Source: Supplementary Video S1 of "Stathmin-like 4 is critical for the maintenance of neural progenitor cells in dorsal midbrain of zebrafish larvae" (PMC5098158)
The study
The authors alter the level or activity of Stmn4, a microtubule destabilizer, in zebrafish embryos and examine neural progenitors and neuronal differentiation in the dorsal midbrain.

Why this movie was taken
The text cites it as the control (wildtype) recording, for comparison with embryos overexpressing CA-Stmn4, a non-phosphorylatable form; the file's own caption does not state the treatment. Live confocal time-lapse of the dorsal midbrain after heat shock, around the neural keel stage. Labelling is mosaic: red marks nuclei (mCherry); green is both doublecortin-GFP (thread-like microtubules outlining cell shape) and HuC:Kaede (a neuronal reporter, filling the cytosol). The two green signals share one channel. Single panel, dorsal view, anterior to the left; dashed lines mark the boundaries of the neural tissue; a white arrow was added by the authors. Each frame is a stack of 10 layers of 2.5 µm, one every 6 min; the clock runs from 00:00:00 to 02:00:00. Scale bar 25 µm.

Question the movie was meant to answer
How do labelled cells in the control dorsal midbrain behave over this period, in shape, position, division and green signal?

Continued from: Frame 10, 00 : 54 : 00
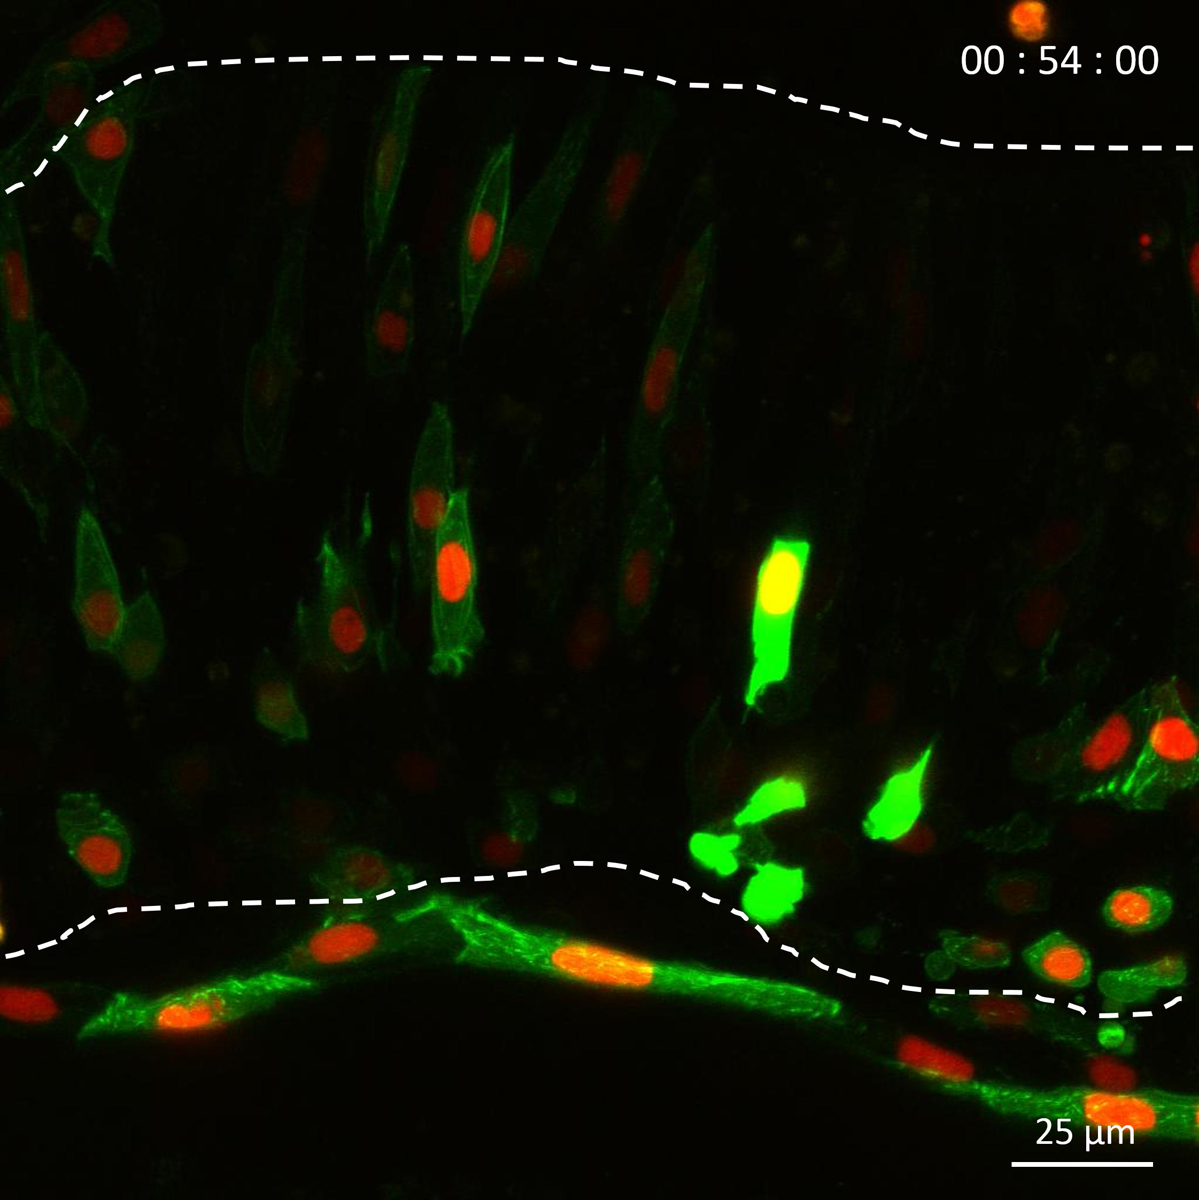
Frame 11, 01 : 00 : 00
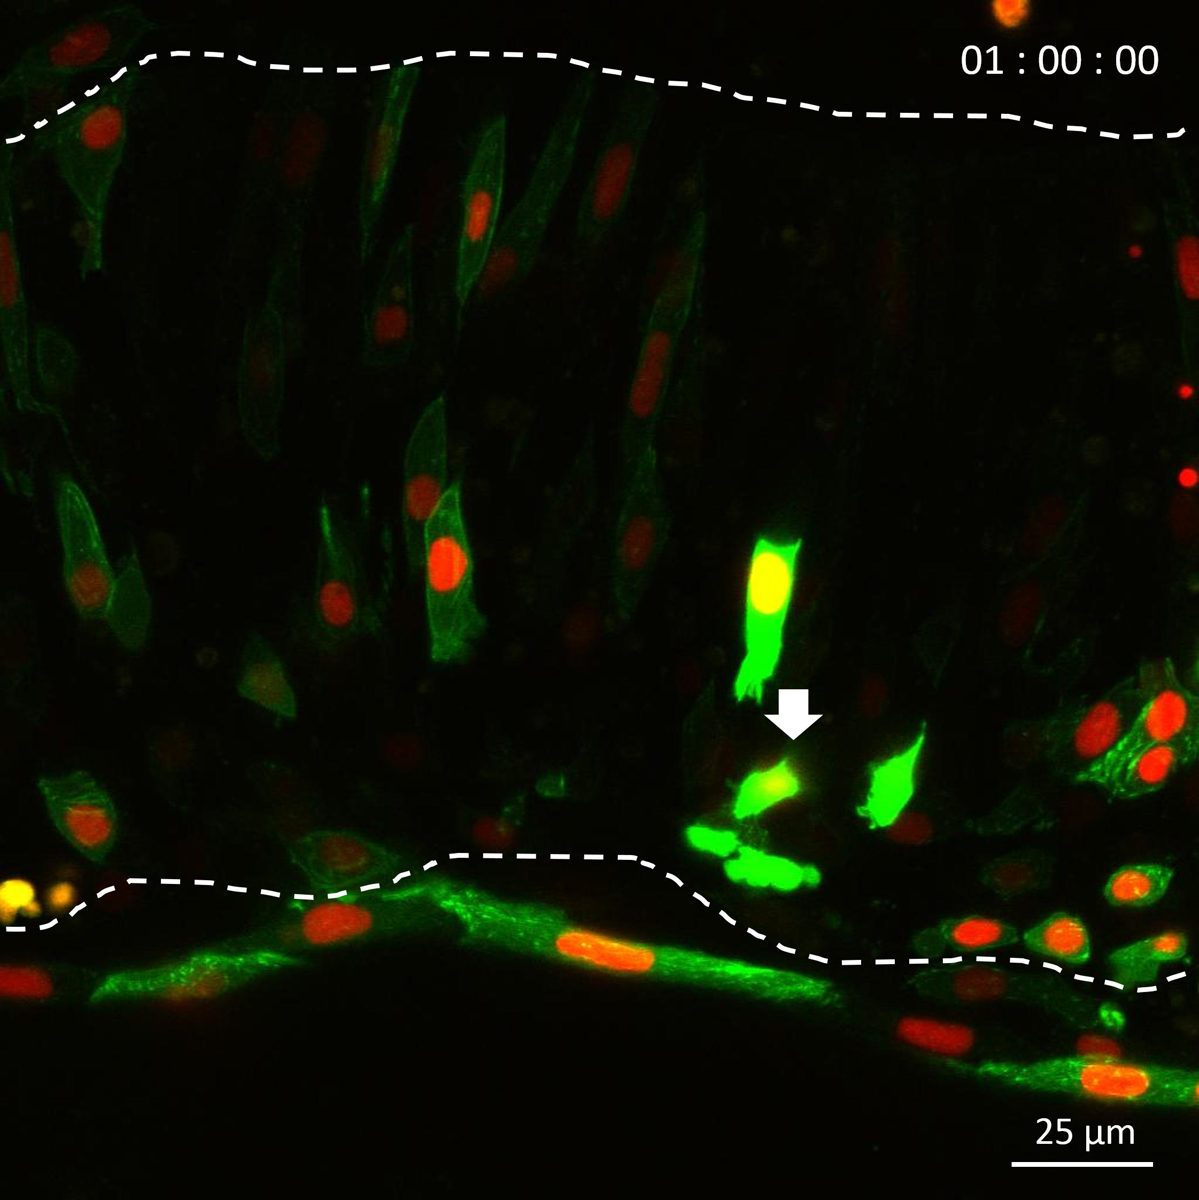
The brilliant lobed structure now looks like at least one living, nucleated cell: its upper piece, marked by the authors' arrow, shows a diffuse mCherry-positive centre and a small pointed tip toward the midline. I therefore withdraw my lean toward fragmentation of that piece and doubt that it is the filled cell's endfoot. The filling fits HuC:Kaede in an early neuron, but was already present. The lower piece spreads along the margin from about 11 to 16 µm, with rounded lobes and a faint lacy link, suggesting active protrusion or blebbing; whether it belongs to the upper cell is unclear.

A third nucleus appears in the microtubule-rich cluster nearby while the neighbouring nucleus keeps its size, so entry into the imaged depth is likelier than division.

The filled cell splits its marginal tip into several short filaments, whereas the broad midline cell smooths its tuft into a blunt foot. The sister nuclei remain about 50 µm apart, supporting the pause.

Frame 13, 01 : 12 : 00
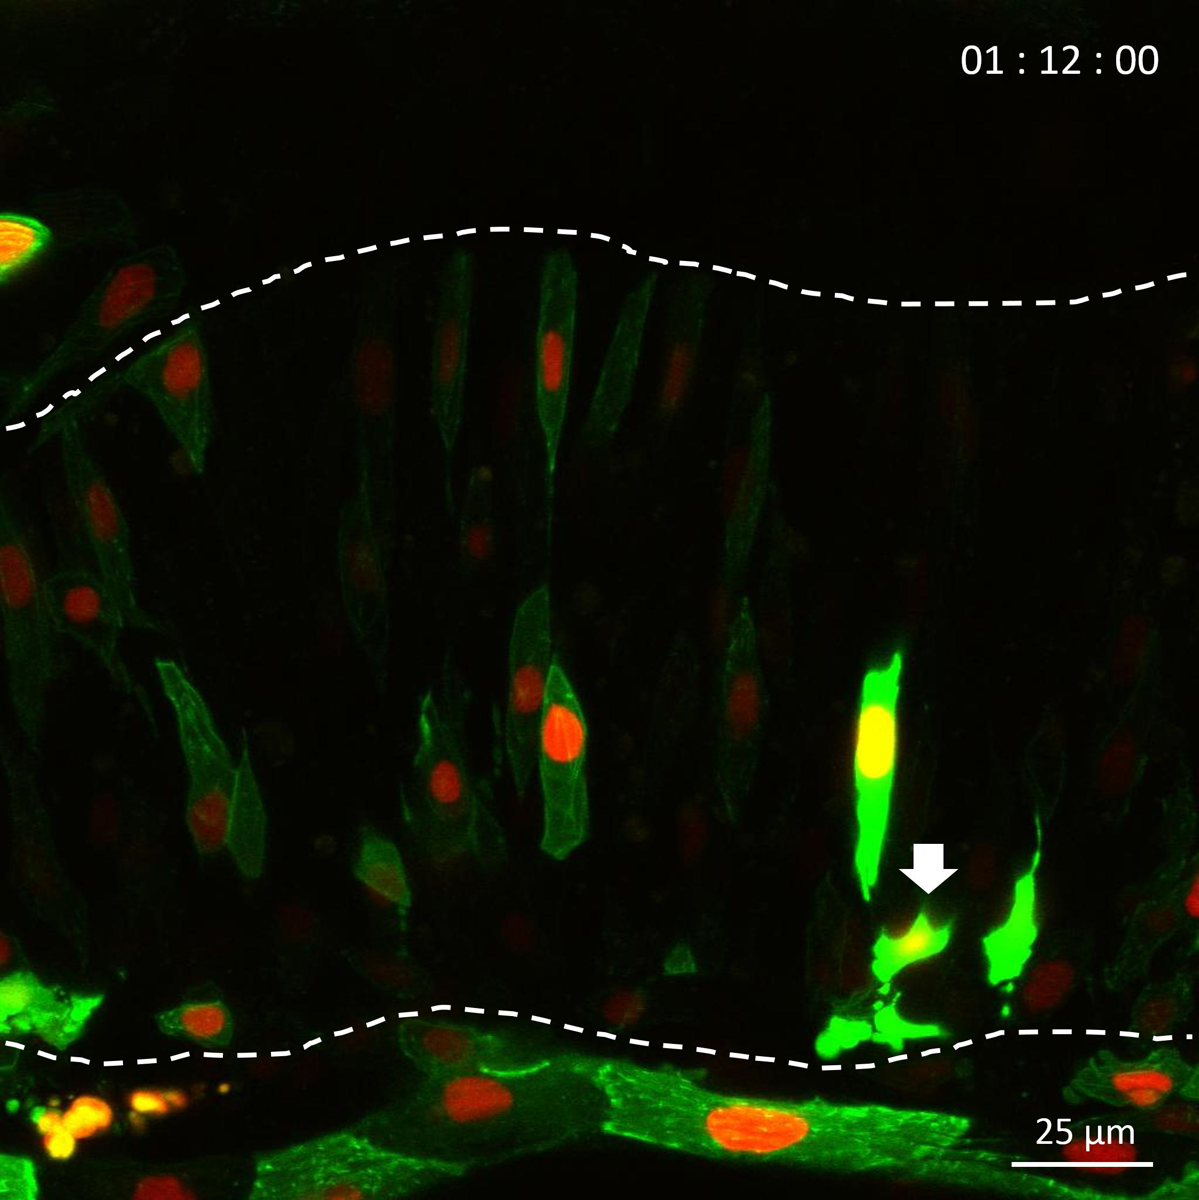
The far midline sister resumes its outward spreading, so the pause I described was temporary. The sisters' nuclei separate from about 50 to 58 µm, already increasing at 6 min, and the far sister also advances on its neighbours, so the large field shift at 12 min cannot explain it. Its body now nearly reaches the margin, while a fine process trails back toward the near sister, consistent with microtubule-supported stretching into a progenitor spanning its half of the keel.

The arrowed cell develops several angular points around its nucleus. A thin, irregular strand now appears to join it to the branching marginal piece, making that piece probably its basal process or endfoot rather than a separate fragment.

The neighbouring triangular profile extends a filament toward the midline, with beads at its marginal end. The filled cell lengthens abruptly from about 31 to 43 µm with the field shift, so its earlier shortening was probably largely depth-related. No division or HuC:Kaede onset is clear.

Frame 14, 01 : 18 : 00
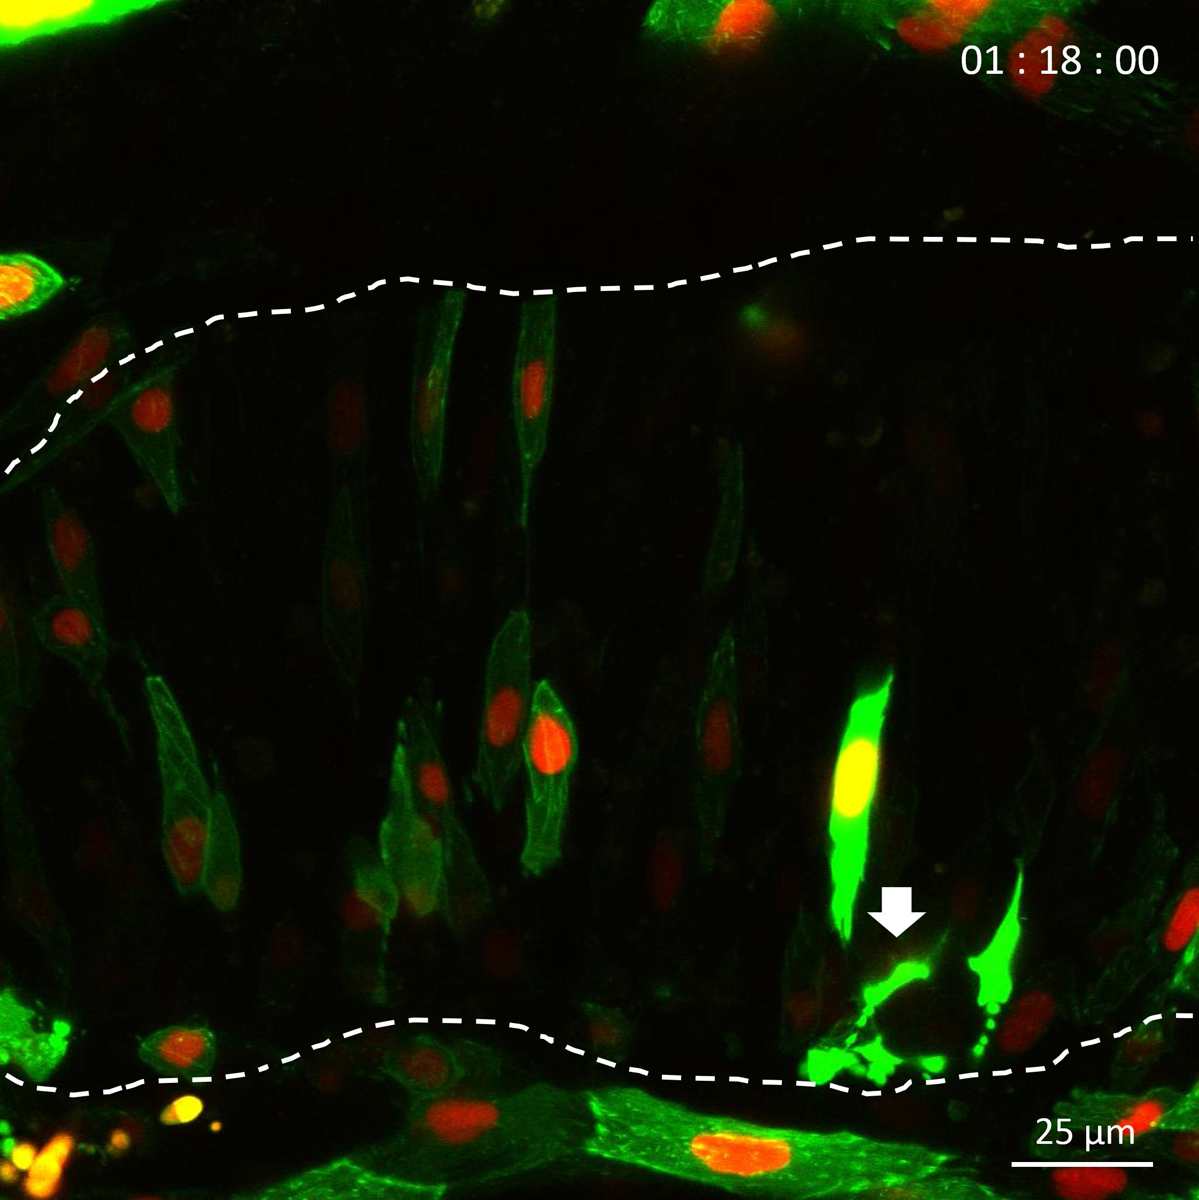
The arrowed cell and its triangular neighbour are being drawn out along the apicobasal axis, consistent with early neurons or progenitors whose slender processes still reach the basal margin. The arrowed cell's body becomes a curved band, with only a diffuse mCherry haze toward the midline and a faint process beyond it, so its nucleus has probably slipped toward or past the edge of the imaged depth. Beaded links still run to the marginal piece, supporting a basal endfoot, while that piece breaks into more separate lobes. In the triangular neighbour, a row of about four beads now extends roughly 8 µm toward the margin, perhaps a thinning basal process, though fragmentation is possible.

The filled cell reaches about 49 µm and its marginal tip forks. Cells newly visible outside the neural tissue show that depth shifted again, so part of each change may be optical. The sisters' nuclei hold at about 58 µm, with the trailing process intact. No division or HuC:Kaede onset is clear.

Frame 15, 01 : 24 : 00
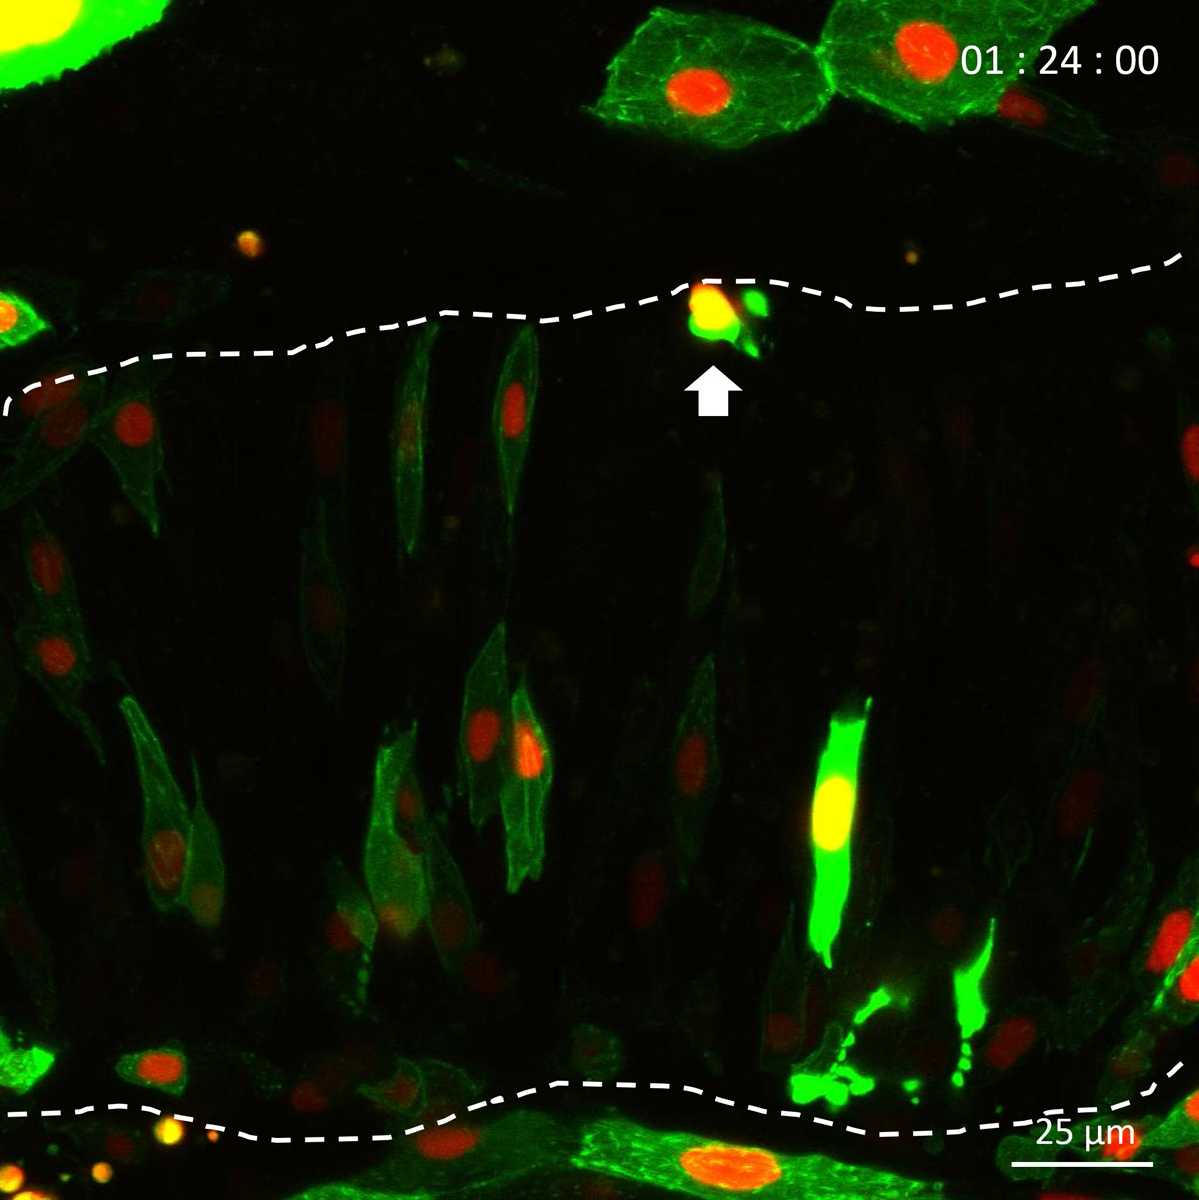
A second strongly filled cell is now visible at the opposite basal margin, where the authors have moved their arrow. Its cytosol and mCherry nucleus form a compact body, with smaller lobes beside it. In neural tube generally, newborn neurons settle basally, so its position and filling fit an early HuC:Kaede neuron, though the lobes also allow fragmentation. A dim, blurred signal already lay nearby at 01:18, and large flat cells outside the tissue come into view together with it, so it probably entered the imaged depth rather than switching on the reporter.

The previously arrowed cell shrinks to a short curved band, loses its mCherry haze and is linked to its marginal lobes by separate beads. Its triangular neighbour also narrows, with beads persisting. Both may be thinning their basal processes, but the depth shift, or degeneration, could contribute.

The filled cell remains about 48 µm long, and the sisters' nuclei stay near 58 µm apart. No division is clear.

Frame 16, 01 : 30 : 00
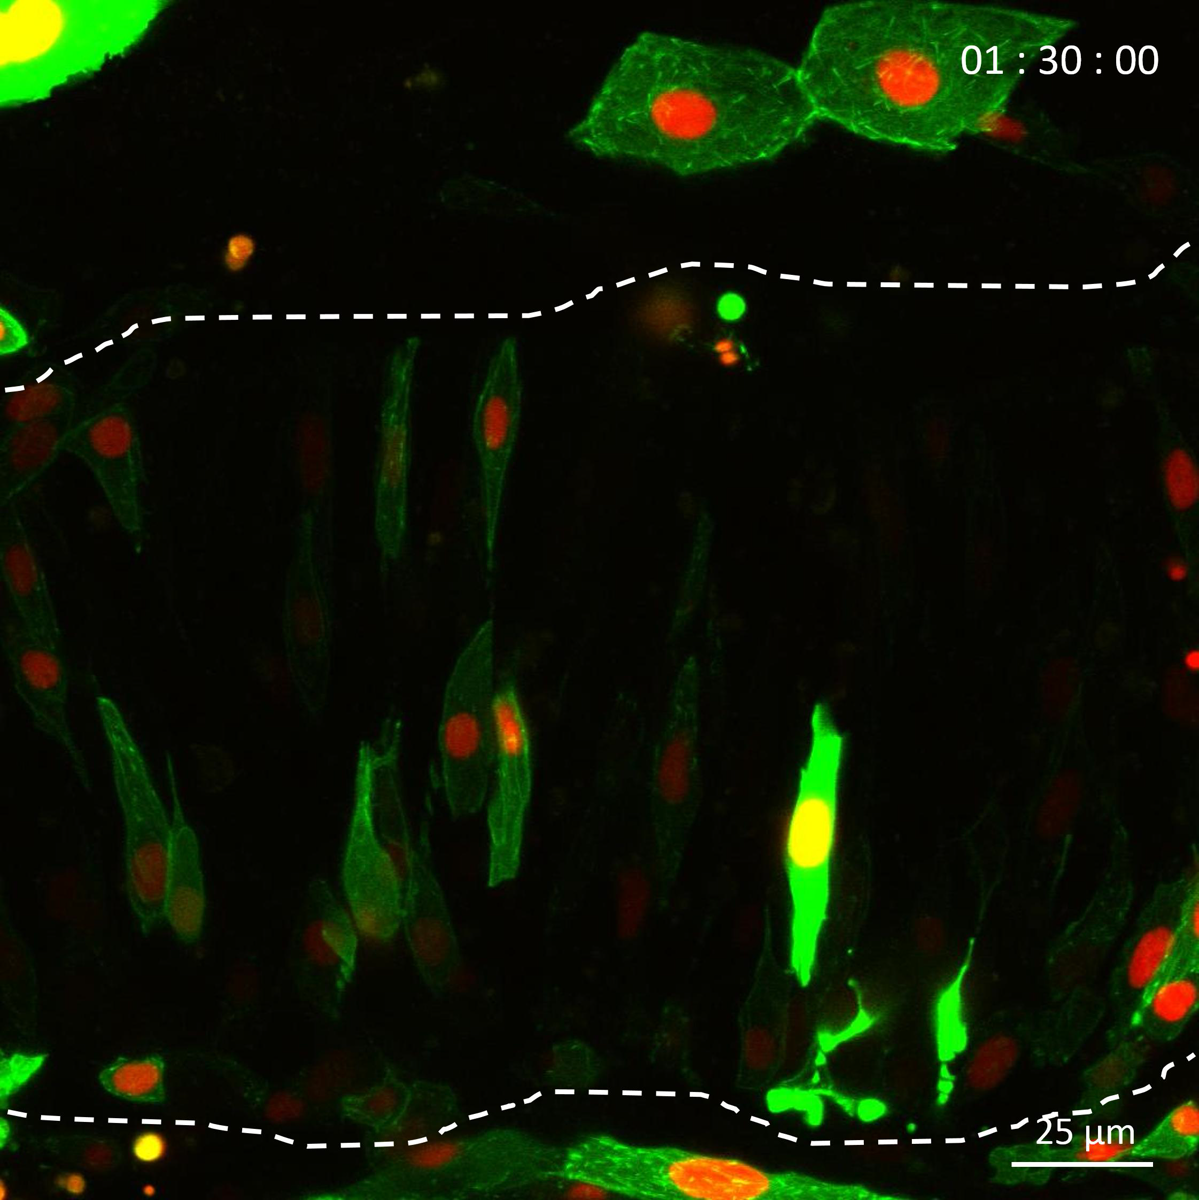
The filled cell at the opposite basal margin probably leaves the imaged depth, so its fate cannot be read here: its sharp body gives way to a diffuse mCherry haze in nearly the same place. Beside it, a smooth sphere of cytosolic signal about 5 µm wide, two small mCherry-positive fragments and fine debris are in focus. They look like apoptotic remains, but could come from the small lobes beside this cell or from another cell, so the early-neuron reading stays open.

The previously arrowed cell and its triangular neighbour look alive. The first sends a fine, curved process toward the midline, while its endfoot spreads along the margin from about 14 to 21 µm, with fewer gaps between lobes. In zebrafish spinal cord, newborn neurons extend transient protrusions along the basal surface [PMC6584357], which this could resemble. In the neighbour, the beads lie closer to the body and the midline filament sharpens. Both favour process remodelling over degeneration.

In the broad midline cell, the nucleus lies about 4 µm closer to the midline relative to the near sister's, but its visible area also falls by about a third and a haze extends beyond it. It is probably tilting out of the imaged depth, so nuclear migration is not established. The sisters' separation stays at 56 to 58 µm. No division or reporter onset is clear.

